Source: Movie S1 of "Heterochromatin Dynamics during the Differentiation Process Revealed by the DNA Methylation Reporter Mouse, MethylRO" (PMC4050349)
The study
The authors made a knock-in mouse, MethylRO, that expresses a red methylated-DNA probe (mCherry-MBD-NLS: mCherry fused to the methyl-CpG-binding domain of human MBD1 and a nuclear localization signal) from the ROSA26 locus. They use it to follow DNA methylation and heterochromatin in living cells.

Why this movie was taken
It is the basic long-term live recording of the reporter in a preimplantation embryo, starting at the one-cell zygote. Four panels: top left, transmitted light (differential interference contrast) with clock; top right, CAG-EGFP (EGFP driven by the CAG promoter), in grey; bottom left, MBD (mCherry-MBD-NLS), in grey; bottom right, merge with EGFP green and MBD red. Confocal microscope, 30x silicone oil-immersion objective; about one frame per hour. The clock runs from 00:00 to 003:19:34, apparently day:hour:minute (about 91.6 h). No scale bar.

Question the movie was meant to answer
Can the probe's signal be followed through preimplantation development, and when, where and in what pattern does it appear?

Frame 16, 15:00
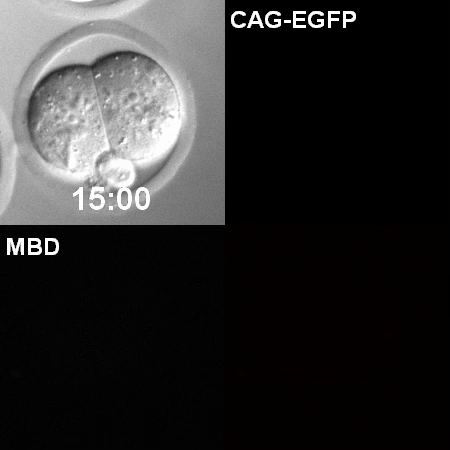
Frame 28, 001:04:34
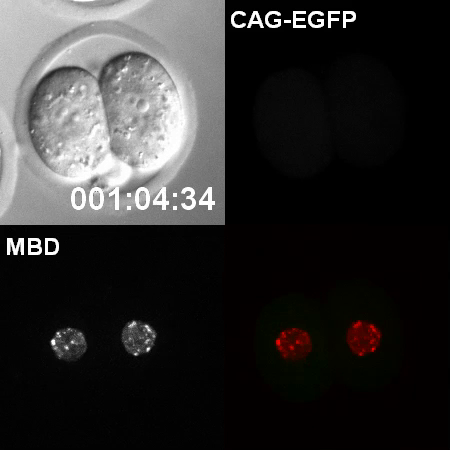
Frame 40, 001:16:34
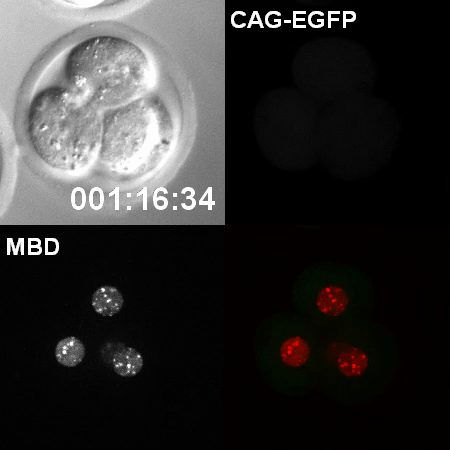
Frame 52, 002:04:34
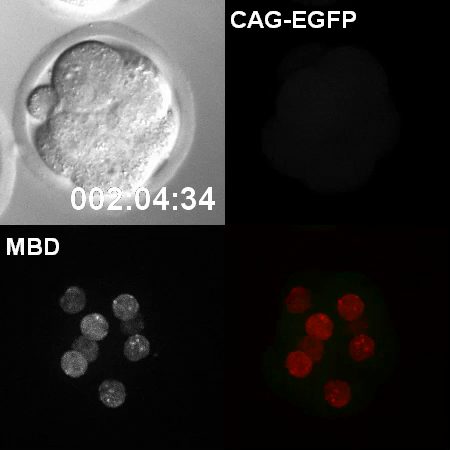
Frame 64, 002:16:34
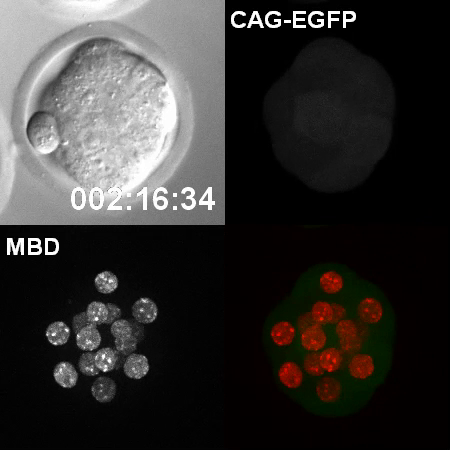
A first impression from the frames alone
MBD foci fade on a cell's own cycle clock rather than on embryo time. Seen: at 001:18:34 the enlarged fast-pair nuclei look more even, while the in-focus slow-pair nucleus in the same embryo still has crisp foci. That nucleus looks smoother only later, around 001:23:34, before its own division. Inference: the lag acts as a natural control, suggesting that the fade follows time since division, perhaps late replication, hemimethylated satellite DNA or chromocenter loosening, rather than an embryo-wide demethylation signal or bleaching. Nuclear enlargement and the second slow nucleus being out of focus limit this reading.

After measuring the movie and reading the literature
DNA-methylation spots fade on each cell's own schedule
In four-cell mouse embryos the bright spots of a DNA-methylation reporter fade at different times in different cells; in the three nuclei where DNA copying was also filmed, they faded while that part of the DNA was being copied.

Cause first: no movie here measures DNA methylation or satellite DNA independently, so why the spots fade is untested. What follows is about when they fade.

Four-cell mouse blastomeres do not divide together, and the first reader saw the methylation-reporter foci fade earlier in the fast pair than in the slow pair. This holds in 3 of 3 measurable nuclei of Movie S1. The two fast nuclei fall from about 2.5-3 to 1.6-1.8 at frames 41-42, when the in-focus slow nucleus is at 2.8-2.9; it reaches its trough of 1.65 at frame 47, before mitosis at frame 49. Its nuclear median hardly changes, so bleaching does not explain the fade. The 5-6 h lag exceeds the 3 h lag in birth, so 'time since division' is not the best description.

Movie S4 carries PCNA, a replication marker. In 3 of 3 nuclei of that embryo contrast half-falls (9.33, 10.17, 10.67 h) while PCNA covers the foci (peak correlation 0.7-0.8 at 9.75, 10.25, 10.58 h). One sister pair, born in a single anaphase, fades 1.3 h apart, and the nucleus that fades first divides last. In these nuclei the first drop therefore goes with local replication rather than with age or approaching mitosis; one sister pair is thin evidence for a rule. In Movie S3, CENP-C spots stay crisp while MBD contrast drops in 3 of 3 nuclei, which argues against focus drift. That movie has no replication marker.

After the trough, contrast partly returns, clearly in 4 of 6 nuclei and doubtfully in 2; the measure is biased upward, though absolute brightness rises too. It is lost again in the last 5-30 minutes before nuclear envelope breakdown. Hemimethylation after replication, displacement at the fork, or loosening of the chromatin could each produce this. Cytoplasmic retention of DNMT1 in cleavage embryos is compatible, not proof.

The central claim is already in the source paper: foci colocalize with PCNA in late S, weaken from G2, are gone by late G2, and never disappear in ESCs. Added here are the within-embryo control, an onset in late S, and a possible rebound. I found none of these in the passages or searches, which cover open papers only.

Limits: three embryos, nine nuclei, compressed 8-bit display video, 2D views, injected markers. A satellite probe with MBD and PCNA in 3D, with and without DNMT1 activity, would decide the cause.

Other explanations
(1) Embryo-wide demethylation signal: against, nuclei in one embryo, including one sister pair, fade at different clock times; under 3%. (2) Bleaching: against, nuclear median over the drop in S4 is 35 to 35, 43 to 42, 29 to 34 while focus brightness falls 151 to 79, 191 to 101, 126 to 80; slow bleaching does exist later (S4 right mean 55 to 46); under 3% as the cause. (3) Focus drift or rotation: against, CENP-C contrast stays about 2.6-3.5 through the MBD trough in S3, and PCNA foci are sharp during the S4 drop; under 5%, but may affect single hourly points in S1. (4) Nuclear enlargement: gradual, cannot give a drop and rebound; minor. (5) Timer since division: against, one sister pair 1.3 h apart; about 10%, as only one pair is traceable. (6) Pure G2 loss as in the text: most contrast is already lost while PCNA foci are present in 3 of 3 nuclei; yet the late-G2 loss is also real. (7) PCNA bleed-through: wrong sign. (8) Satellite decondensation versus loss of probe binding: undecided, about equal. Cytoplasmic DNMT1 in cleavage embryos (PMC1208874) makes hemimethylation plausible but does not predict a quick rebound.

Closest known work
Nearest: PMC4050349 (source, opened): same probe, stage and cell-cycle-dependent disappearance; it places the onset in G2 from an example nucleus. Left as possibly new: onset during late S (3 of 3 PCNA nuclei), partial rebound (4 of 6), within-embryo asynchrony as a control. PMC3517311 (opened, matched passages): 3D-FISH, chromocenter-like pericentromeres by late four-cell stage; fixed time points, no S/G2 staging in passages read. PMC5511286 (opened, matched passage): zebrafish MBD reporter through the cell cycle; no late-S fade in the passage read. PMC1208874 (opened, matched passages): DNMT1 retained in the cytoplasm of preimplantation embryos. Not opened, abstracts only: PMC2266903, PMC5643148, PMC12549960.

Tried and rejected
Against or weakening the reading: (a) S4 top nucleus shows no convincing rebound (2.25 to 2.45; brightness 79 to 88) and S4 left only a small one (2.36 to 2.70; brightness 80 to 84), so 2 of 6 do not clearly support it. (b) The rebound figure is the maximum of a running median after the minimum, so it is biased upward, and the CENP-C nuclear medians fall (35 to 30, 37 to 33, 33 to 28), which inflates the ratio; absolute focus brightness also rises (57 to 67, 67 to 80, 67 to 76; S4 right 101 to 124). No significance test was made. (c) In S1 the fade aligns with mitosis as well as with replication. (d) PCNA contrast peaks at 9.50, 10.58 and 11.58 h, so in the left nucleus the half-fall comes 0.9 h before that peak. (e) Two-cell nuclei keep clear foci until shortly before division where tracks are usable (S4 left 3.0-3.7 then 2.06), so a long G2 fade is not seen there; two of four tracks were poor. Discarded: S1 slow-nucleus tracking f36-38 (ratios 4-19), merged-nucleus ratios in a check, and S4 right after 13.5 h, where the tracker loses the nucleus and then picks up other objects. ESC trace: one nucleus, fixed disk, no S-phase marker.

